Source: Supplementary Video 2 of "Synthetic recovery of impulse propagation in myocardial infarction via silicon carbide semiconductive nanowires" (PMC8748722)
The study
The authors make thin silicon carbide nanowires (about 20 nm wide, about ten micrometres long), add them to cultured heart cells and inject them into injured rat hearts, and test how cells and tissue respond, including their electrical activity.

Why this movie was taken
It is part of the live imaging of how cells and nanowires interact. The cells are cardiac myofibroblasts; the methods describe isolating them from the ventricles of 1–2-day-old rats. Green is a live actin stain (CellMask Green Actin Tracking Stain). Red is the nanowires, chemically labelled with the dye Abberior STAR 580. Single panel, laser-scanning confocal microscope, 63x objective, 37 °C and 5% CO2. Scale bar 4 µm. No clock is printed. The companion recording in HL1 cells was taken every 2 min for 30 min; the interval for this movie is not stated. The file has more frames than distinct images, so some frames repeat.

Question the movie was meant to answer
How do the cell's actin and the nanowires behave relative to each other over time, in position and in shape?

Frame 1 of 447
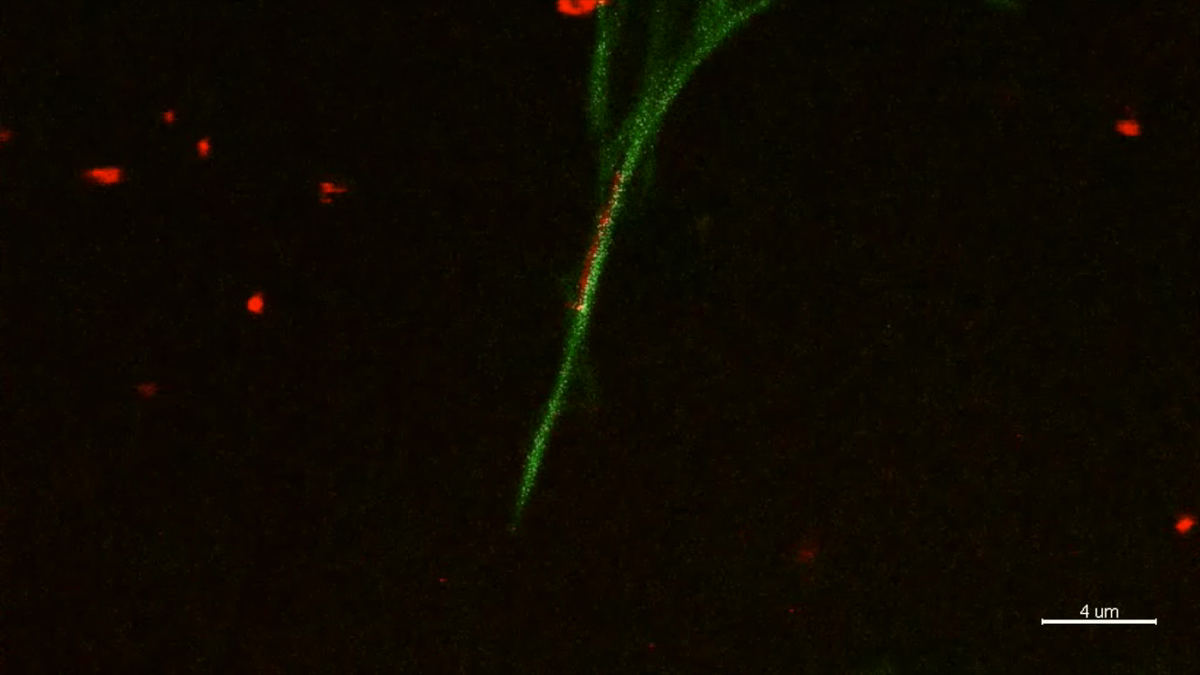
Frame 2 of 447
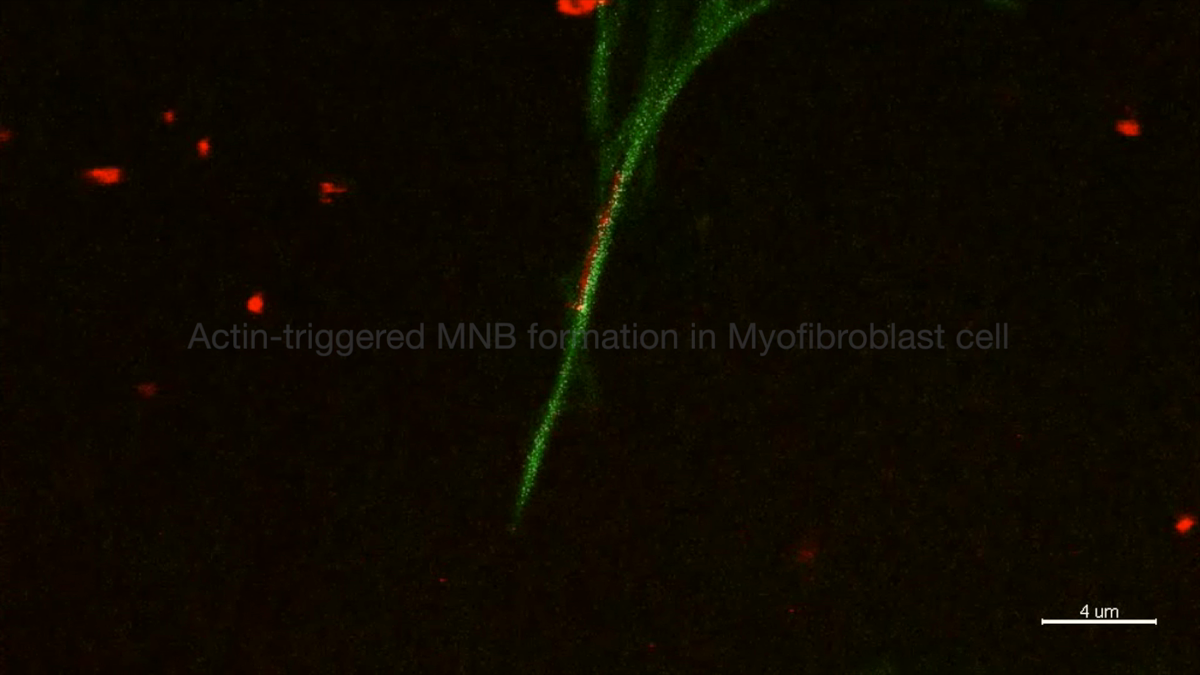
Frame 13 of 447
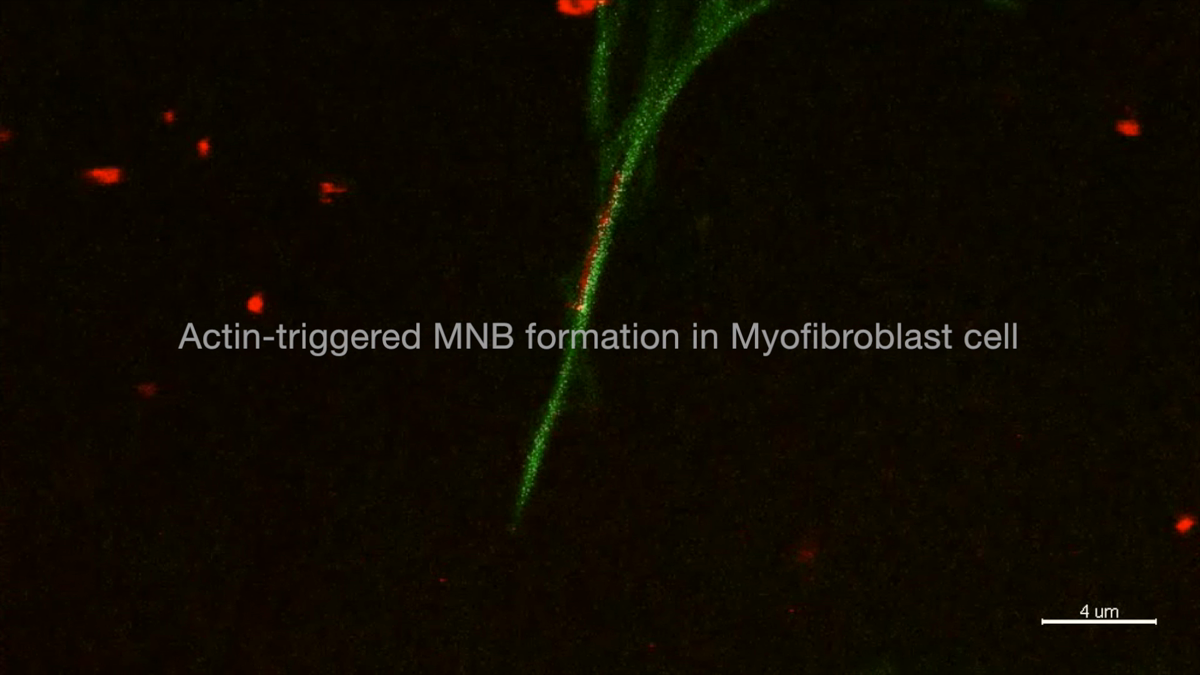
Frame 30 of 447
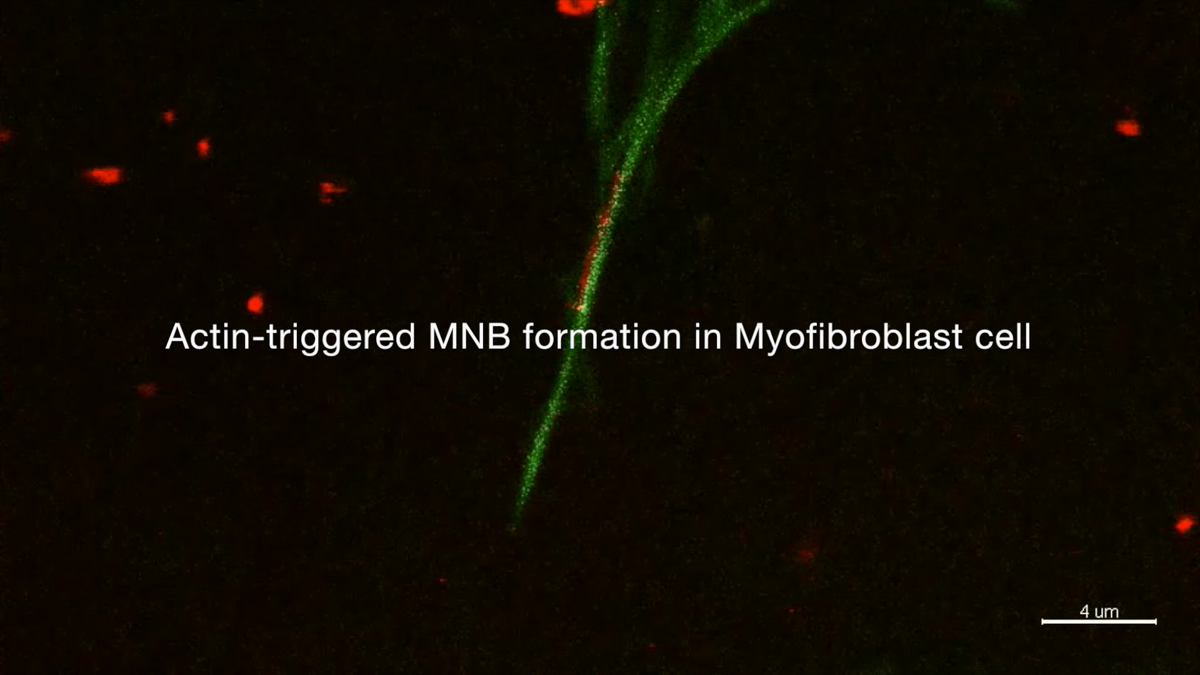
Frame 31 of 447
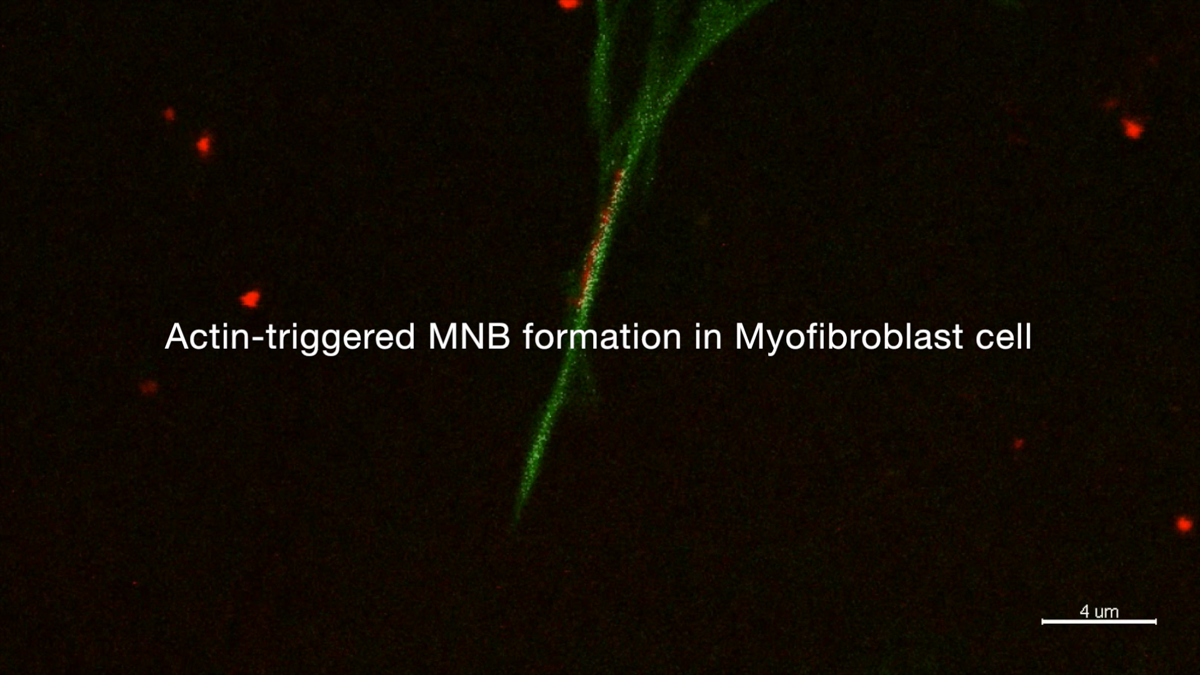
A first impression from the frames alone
The cell carries a rigid wire steadily inward along a process that does not itself retract. Seen: relative to off-cell pieces that stay put, both wire ends and the end spur move about 0.9 µm toward the cell body over about 15 scans, in small steps of mostly the same direction. The wire keeps its length, while the process tip and side web hold their places within about 0.3 µm. Known: rearward actin flow carries surface-bound cargo such as viruses along thin processes. Inference: the wire is coupled to an inward-moving layer (actin or membrane) within an otherwise anchored process. If the interval is the 2 min of the companion HL1 recording, this is only about 0.03 µm/min, closer to slow bundle shortening or lamellar flow than to fast filopodial surfing. The near-constant pace argues against one-off settling. The true interval is unknown and only one wire is followed.

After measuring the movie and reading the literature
Nanowire creeps toward cell while tip stays put
In one filmed heart myofibroblast, a nanowire lying along a thin arm of the cell shifted almost a micrometre toward the cell body in about half an hour while the arm's tip stayed nearly in place; what pulled it was not tested.

The main limit first: this is one wire in one cell (1 of 1), with no drug test, no fixed cell and no 3D stack. The movement is measured; its cause is not.

The observation holds. Over 15 distinct scans, after registration to three off-cell spots, the wire's upper end moves 0.81 µm and its lower end 1.00 µm toward the cell body. Pace is nearly constant, 13 of 14 upper-end steps are inward, and apparent length falls by at most about 4%. The bead pattern inside the wire moves with the ends (correlation 0.79 at the end displacement, -0.15 if assumed still, 28 scan pairs), and the spur patch moves too. This argues against tilt, a shifting optical section or bleaching from one end. The process tip is nearly still by pattern matching, though thresholds allow about 0.4 µm of retraction. Chained tracking suggested more tip motion, but the same method reported no motion for the middle of the plainly moving wire, so I do not rely on it.

Supplementary Fig. 3a shows this same cell at 2, 10, 20 and 30 min. From that I infer 2 min per scan and about 0.03 µm/min.

The first reader inferred an inward-moving layer in an anchored process. I rate slow contraction of the whole cell between anchored corners somewhat higher (50% against 30%). The wider published view shows the concave cell edge about 1.15 µm further in by 30 min, about as far as the wire, while the corners stay near their places (by eye, two time points). Actin in the gap between web and wire gives only mixed support: 3 of 6 tests drift inward above a shuffled null, 1 drifts outward above it and 2 fail, and windows near the tip contradict each other. A strand on the cell side even moved the other way. Stretching of the process is thus suggested, not shown, and a slow layer remains possible. Classical fast surfing is unlikely, as known cargo moves roughly 60-90 times faster.

The paper shows these frames but, in the parts examined, reports only actin coverage of the wire. The HL1 movie offers no valid repeat. The nearest known result is inward carriage of virus on filopodia by actin flow; what is new is one slow, rigid case on a myofibroblast. The next test is many wires, with edge and actin tracked together, before and after blebbistatin, and on fixed cells.

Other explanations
1. Inward-moving actin or membrane layer over an anchored process, the first reader's reading (about 30%). For: steady, along the process, tip held; a slow lamellar layer is not excluded, and the failure to track actin beside the wire leaves it open. Against the fast form: 0.03 µm/min compared with 2.2 ± 0.8 µm/min for virus on filopodia and about 46 nm/s for beads on lamellipodia, roughly 60-90 times faster.

2. Uptake or motor transport of an internalised wire (about 10%). For: internalised nanowires gather near the nucleus. Against: very slow, no bursts seen at this sampling. Whether the wire is inside the membrane is not shown.

3. Drift, focus change or tilt (about 5%). For: brightness in both channels rises and partly falls, which suggests some focus change, apparent length falls up to 4%, and only in-plane spots are available. Against: three steady spots, both ends moving the same way, beads and spur moving with them.

4. Passive settling or sliding (about 5%). Against: near-linear motion through 15 scans. No fixed-cell control exists.

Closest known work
Nearest: PMC2518865 (opened at passages): virus particles move toward the HeLa cell body along filopodia and retraction fibres by actin rearward flow, 2.2 µm/min, stopped by blebbistatin. Same: bound cargo moving inward along an actin-rich process. Differs: particles not a 5 µm wire, about 60 times faster, hundreds tracked (n = 242), drugs tested.

PMC5299216 (opened at passages): bead on a fibroblast lamellipodium moves with labelled actin at about 46 nm/s. Same: foreign object coupled to actin. Differs: lamellipodium, about 80-90 times faster.

PMC6588221 (opened at passages): nanowires taken up by lung cells lie near the nucleus at 48 h; uptake needs actin and dynamin. It cites active inward transport of silicon nanowires, a study not found in the searches and not read. Differs: fixed-cell positions, no tracking along a process.

PMC12273512 (opened at passages): fibroblasts take up silicon nanowires; no motion described in the passages read.

What is left as new: one measured slow, rigid inward shift of a silicon carbide wire on a myofibroblast process whose tip stays nearly fixed.

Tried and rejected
First end, spur and web routines failed because of the title and thresholds; replaced by a corrected edge fit. Chained patch tracking slid along the straight bundle: it gave 0 px for the wire middle and 13-18 px for tip and shaft, so it is reported but not relied on. Green fork matches of up to 39 px and a +4.7 px/scan proximal window were put down to strands swinging sideways. Green on the wire rises (17.7 to 25.6) together with red (44 to 61), so it was not used as evidence for actin recruitment. Green texture matching by median lag gave mixed lags and was replaced by the shuffled-null test. Searches found no tracked nanowire along a cell process.

